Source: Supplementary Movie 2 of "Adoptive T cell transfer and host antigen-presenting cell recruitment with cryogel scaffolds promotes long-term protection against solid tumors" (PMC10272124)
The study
The authors make injectable, macroporous cryogel rods from alginate and type I collagen, load them with T cells and immune factors, and test them as local cell depots beside tumours in mice.

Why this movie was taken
It belongs to an in vitro test of whether the scaffold needs adhesion motifs. T cells (the methods describe mouse splenic CD8+ T cells, activated with CD3/CD28 beads) were loaded into pre-formed cryogels made either of alginate only or of alginate plus collagen, which provides adhesion ligands. Movies 1 and 2 are cited together for this comparison; neither the caption nor a label says which material is shown here. Cells were stained with CellTracker Deep Red, but the frames are greyscale and look like transmitted light, with no colour channel visible. Single panel, 20x objective. The methods state 2 h of imaging at 60 s intervals; the file has only about 44 distinct frames, so the span shown is uncertain. No clock or scale bar is visible.

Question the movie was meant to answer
Do T cells inside this scaffold move, and if so, how fast and how far?

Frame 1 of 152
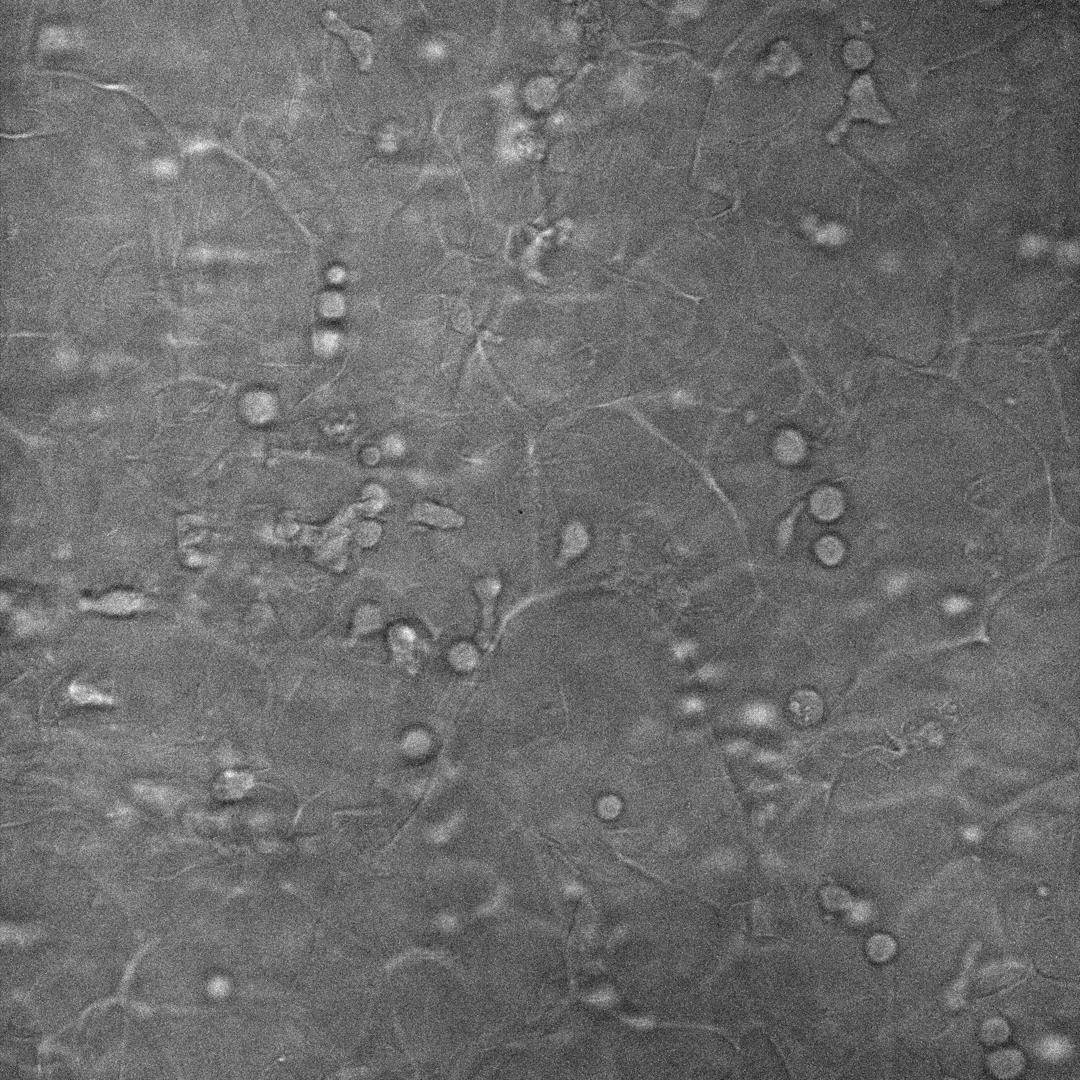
Activated CD8+ T cells sit in the pores of a cryogel, a sponge of thin polymer walls formed as ice crystals froze out and later melted. The curved, branching lines are probably those walls seen edge-on, and cells blurred above and below focus show that the population is spread through depth. A motile T cell polarises: actin polymerisation pushes out a leading edge while myosin contracts the rear, the uropod. In other 3D matrices, T cells can crawl with little integrin adhesion by squeezing against their surroundings, but open pores may offer less to push on, so collagen ligands could matter. That is what the alginate versus alginate-collagen comparison tests; which gel this is remains unstated.

At the start the T cells are in mixed states. Many are smooth spheres, some in short rows or pairs, as expected of resting or unattached cells. Others are spindle-shaped, triangular or drawn into a tail, including one tapering cell beside a wall and several elongated ones near a cluster, so part of the population already appears polarised. One round cell with coarse granules may be dying. Polarised shape suggests crawling but does not prove it, since a cell wedged against a wall could look the same; displacement and shape change in later frames will decide.

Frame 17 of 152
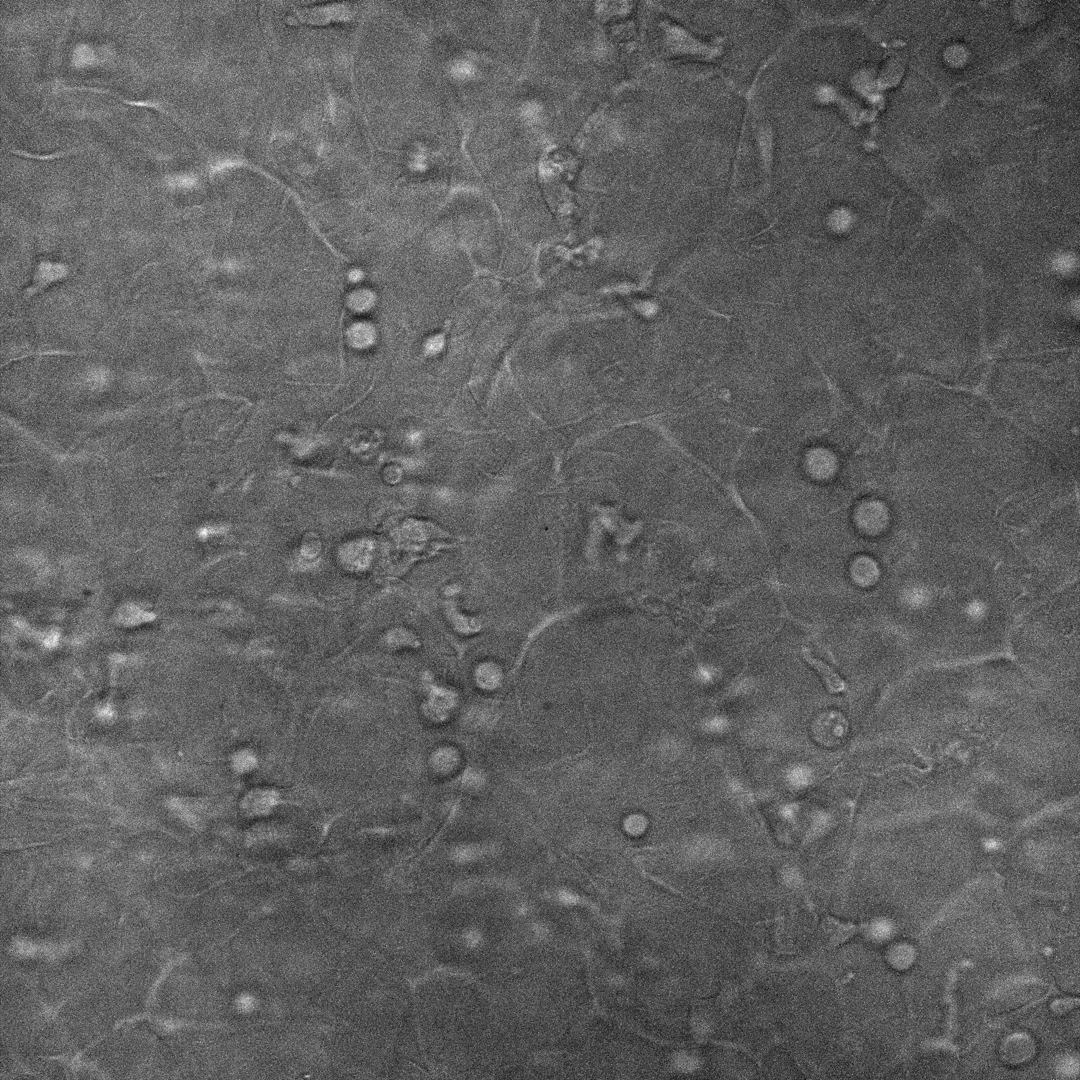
Part of the T cell population is actively crawling and reshaping, so many of the polarised shapes in the opening frame are not simply passive wedging. The walls drift together, so motion is judged against them. The elongated cell beside two spheres is the clearest traveller: it crawls more than three cell diameters to the granular cell, passing through tailed, branched and rod-like shapes, and its fastest step covers over one diameter. In the central pore a second elongated cell arrives and lies against the teardrop-shaped cell, so the branched outline there is two cells in contact. The cluster rearranges, while the spindle cell near the left edge of the field rounds up and tapers again with little net travel. These changes probably reflect repeated actin protrusion and myosin contraction, with only some cycles gaining traction.

One sphere beside granular debris is replaced, at nearly the same spot, by an irregular elongated cell. It probably polarised there, suggesting that rounding can be reversible, although a swap of cells remains possible. Other spheres and the granular cell mostly just follow the drift. The vertical row slides about one diameter past its wall as an unchanged unit, probably passively, so motility is uneven. Adhesive and adhesion-independent crawling both remain possible, and the uncertain frame timing prevents a speed estimate.

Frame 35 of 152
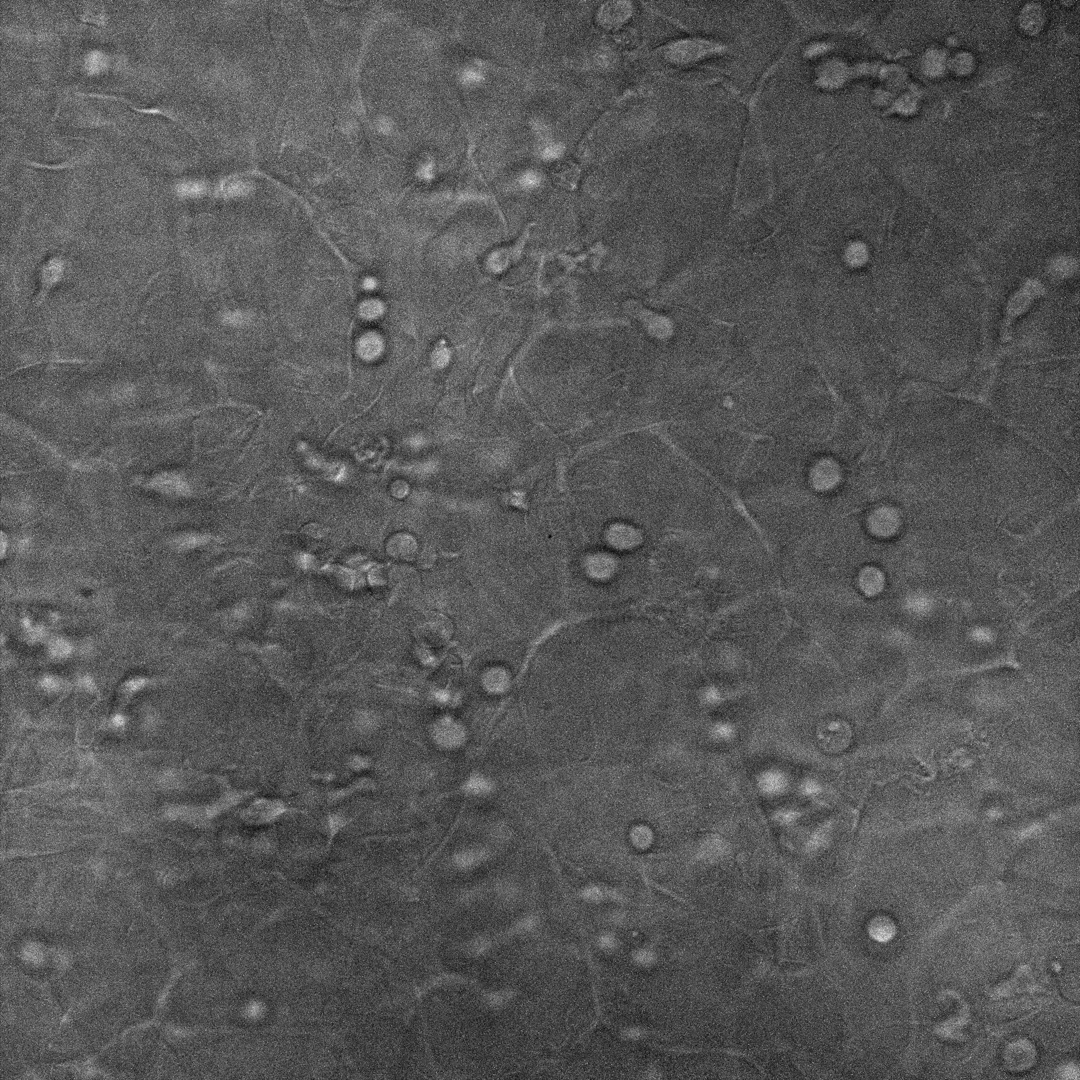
The motile T cells keep cycling between stretched and rounded shapes, and only some of them travel. The elongated cell beside the granular sphere has left, and new tailed cells have arrived near the debris in the upper centre and along a wall. The tapered cell between the upper debris and the vertical row stretches and shortens with little net travel, so protrusion alone does not guarantee traction. The trio and the vertical row of spheres only follow the gel's drift. One lone sphere below the top cluster shifts beyond that drift without visibly polarising, then stays put; it was probably nudged or settled. Two spheres at lower right slide together until only one outline is seen, so one probably now lies above the other.

The two cells in contact in the central pore separate into smooth, rounded bodies, one of them briefly stretching into a rod first. Each therefore completes its own cycle of extension and retraction while staying beside the other. Near the top, the small cluster repeatedly rearranges into a longer, larger group. Activated CD8+ T cells elsewhere aggregate through LFA-1 and ICAM-1 (PMC6143661), so cell-cell adhesion may hold this group together, though a shared pore could also collect them.

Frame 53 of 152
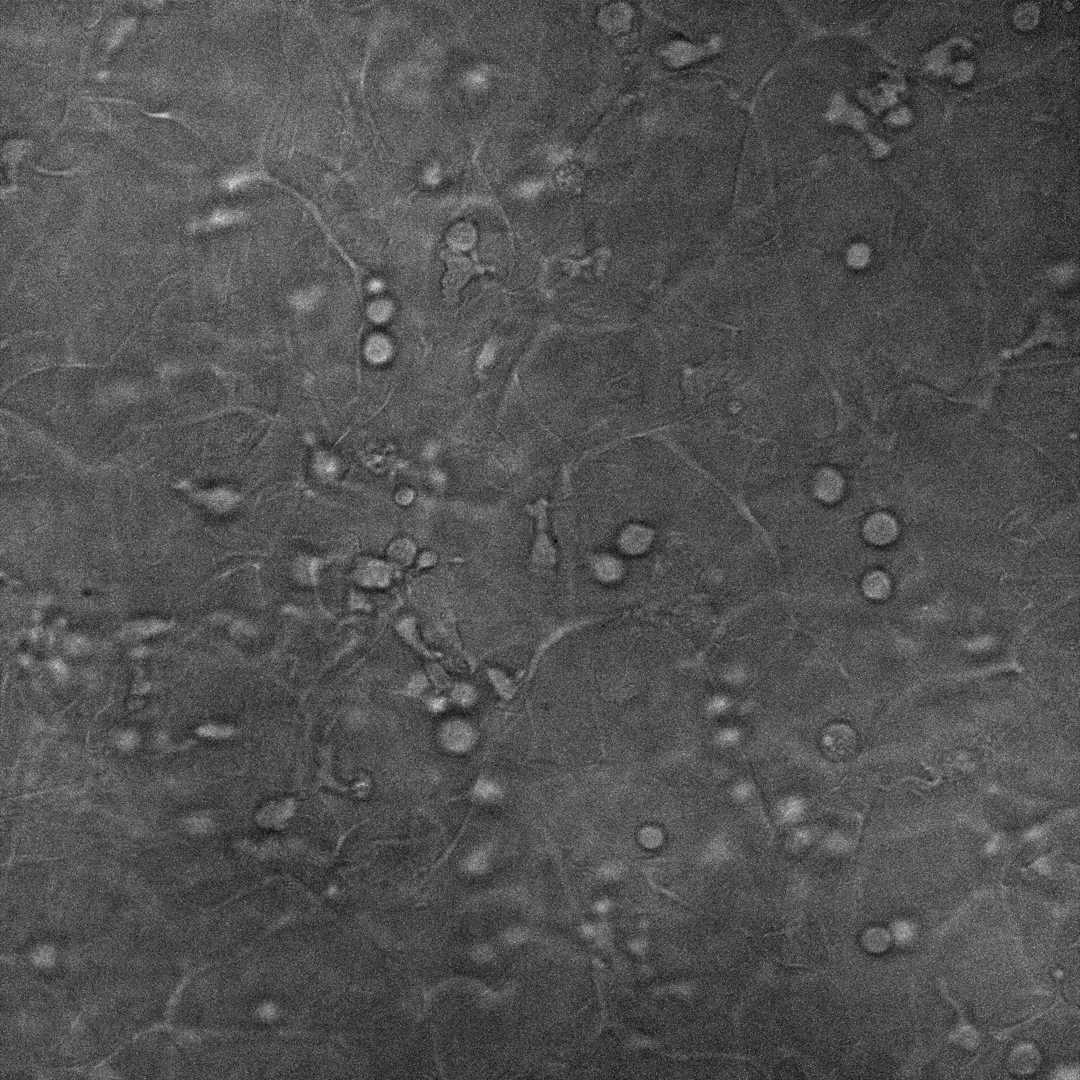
The crawlers keep polarising and retracting, and this interval shows most clearly a rounded T cell leaving its resting shape. The sphere beside the curved wall holds its place, then becomes a wedge tapering along that wall. This strengthens the earlier reading of polarisation in place, probably as actin protrusion outgrows cortical tension where the cell touches the scaffold.

Travel remains uneven. The spindle cell at left advances about one cell body beyond the drift, its thin tail trailing like a uropod. The tailed cell in the upper centre moves down across its pore and fades out of focus, so some migration runs in depth and in-plane tracks will miss it. The central pair briefly stretches and rounds up again without separating, while a dumbbell-shaped crawler closes in from the neighbouring wall.

The top cluster now divides into two groups with protruding cells, so any cell-cell adhesion there is loose and reversible. At lower right a second sphere reappears beside the first. Two spheres had merged into one outline here earlier, so the hidden partner has probably slipped back into view, which does not require division. The vertical row and the trio still only drift.

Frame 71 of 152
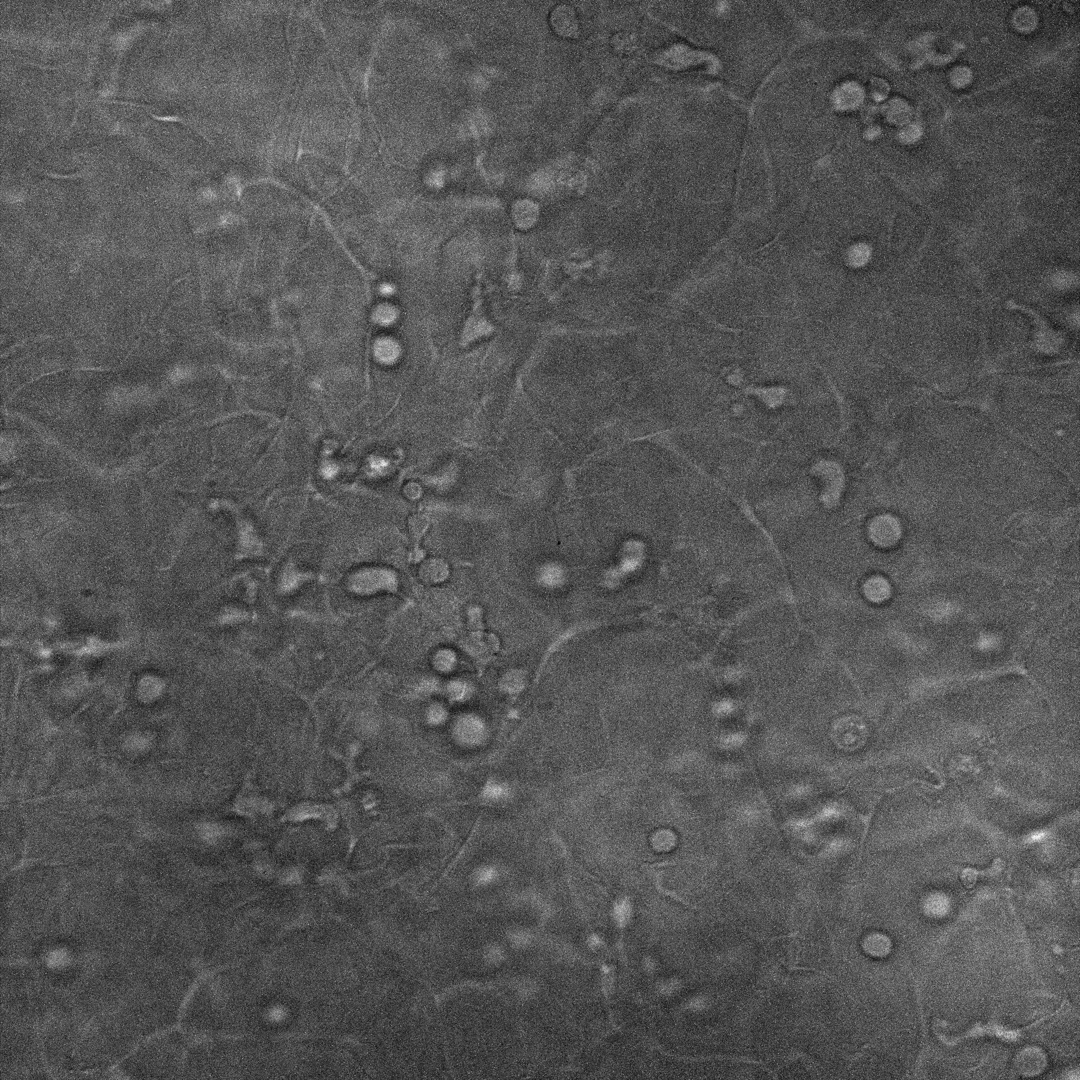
The quiet T cells are not fixed in that state: the uppermost sphere of the trio, which had only drifted, abruptly bends into a bean shape late in this interval, while its two partners stay round. It has probably broken symmetry, with actin protrusion on one side, so the earlier split between movers and drifters is partly one of timing. A wedge-shaped crawler had already come back into focus about three cell diameters away, so a cue from it is possible.

In the upper centre, a rounded cell and its ragged neighbour part. The first seems to deform, shift and round up again, while the other creeps the opposite way as a wedge. The dumbbell-shaped crawler joins the central pair, and the bodies reshuffle into a lone sphere and a lobed pair. The left spindle cell advances early, then its tail tip holds while its body swings, shortens and re-extends. That tip is probably tethered, by adhesion or by pinching in the mesh, so traction can also hinder travel.

One cell of the top cluster draws out a long process whose bulbous tip also stays in place, then shortens it and rounds up within the group. The lower right pair separates with both cells still round, so drifting or passive displacement could explain that without crawling. The vertical row and granular cell still follow the gel.

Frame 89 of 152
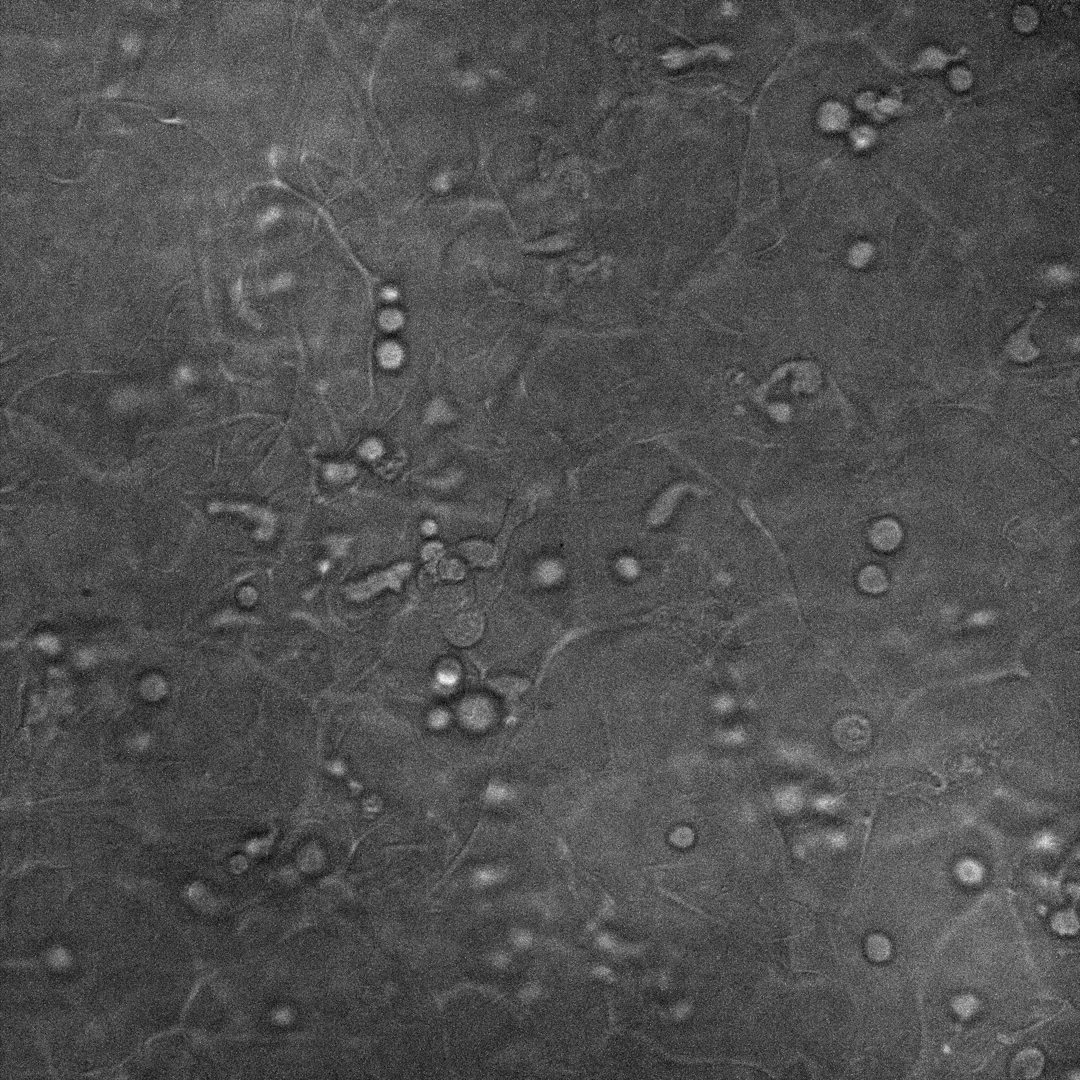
The T cell that broke symmetry in the trio has now turned polarity into migration. It leaves its two round partners at once, moves two to three cell diameters up its pore in a few steps with a trailing tail, and meets the wedge-shaped crawler already waiting there; the two then stay together, changing shape. A previously drifting cell can therefore become a fast crawler. Because it heads for a nearby crawler, recruitment by that neighbour cannot be excluded, and nor can a path set by the pore.

In the central pore, the two-lobed body separates into its two cells. One, elongated, moves off toward the nearby wall; the other also stretches, then rounds into a sphere and stays behind. The wedge between the upper debris and the vertical row keeps moving down its pore as it blurs, so some crawlers hold direction while drifting in depth.

By contrast, the bean-shaped cell at left becomes lobed and elongated almost in place, and the left spindle still pivots about its held tail tip. Protrusion without release at the rear probably limits their travel. The top cluster spreads, then rounds up again, and the vertical row stays put.

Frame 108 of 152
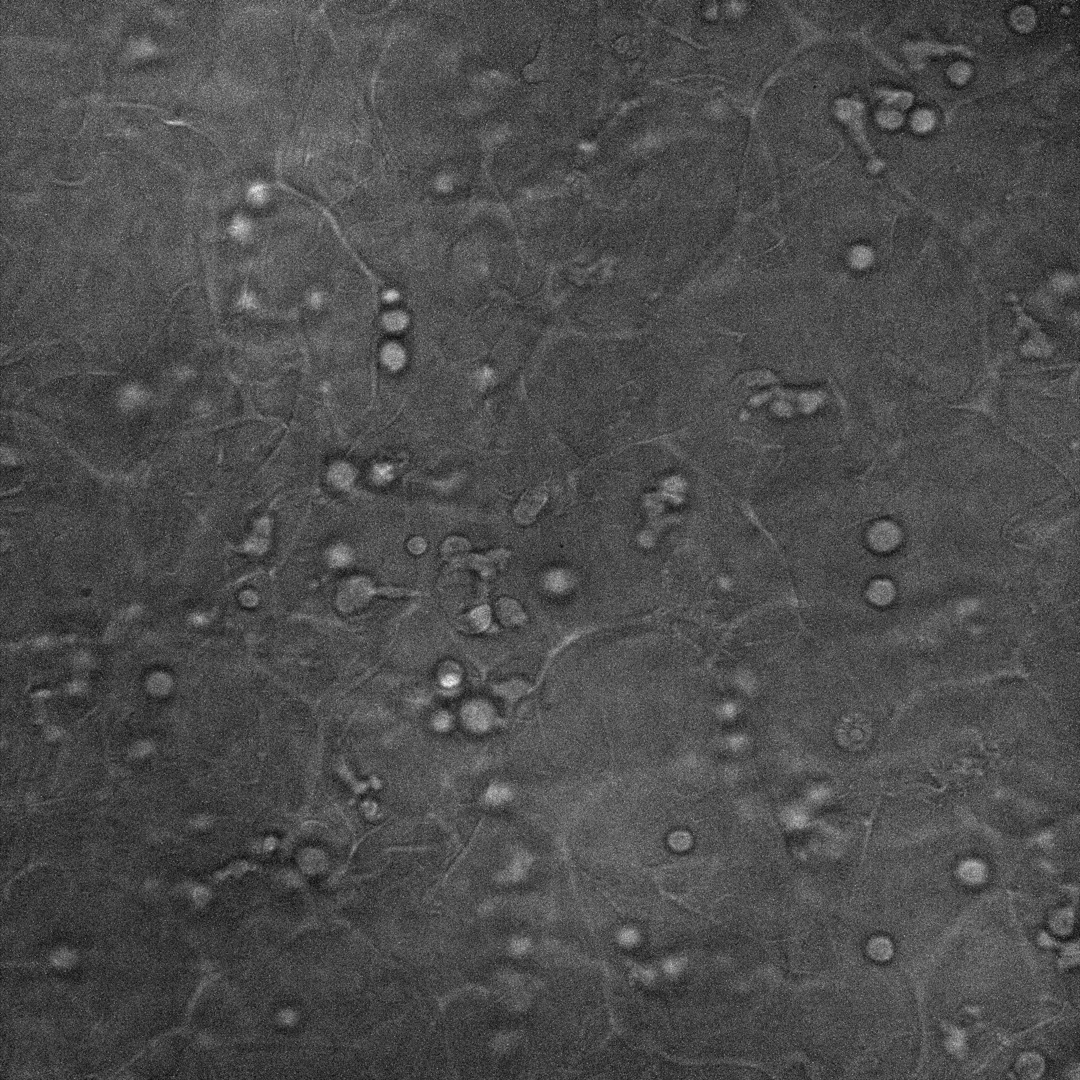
A T cell that had rounded up after leaving its pore-mate now crawls again: the sphere below the crescent-shaped cell stays round at first, sprouts a protrusion, stretches into a dumbbell and moves about two cell lengths up to rejoin that same cell. Rounding is therefore a reversible pause in an already active cell. The reunion could reflect a shared pore or a cue from its neighbour; one encounter cannot distinguish these. At lower left another sphere tapers briefly and rounds up again in place.

Beside a heap of pale, flat-looking cells in the centre, an elongated cell first extends, then gathers most of its body into a rounded mass while a thin process stays stretched toward the heap. That process is probably an anchored tail, held while cortical contraction pulls the body back. The left spindle instead loses its held tail late in the interval and gathers into a compact body, so such anchors can let go. The elongated cell near the top edge lingers, then moves quickly to the field's border, so stalls can be followed by bursts.

The top cluster re-polarises, one cell again forming a long, bulb-tipped process that ends almost where an earlier one did, while the paired crawlers to the right stay together. The vertical row and granular cell remain quiet.

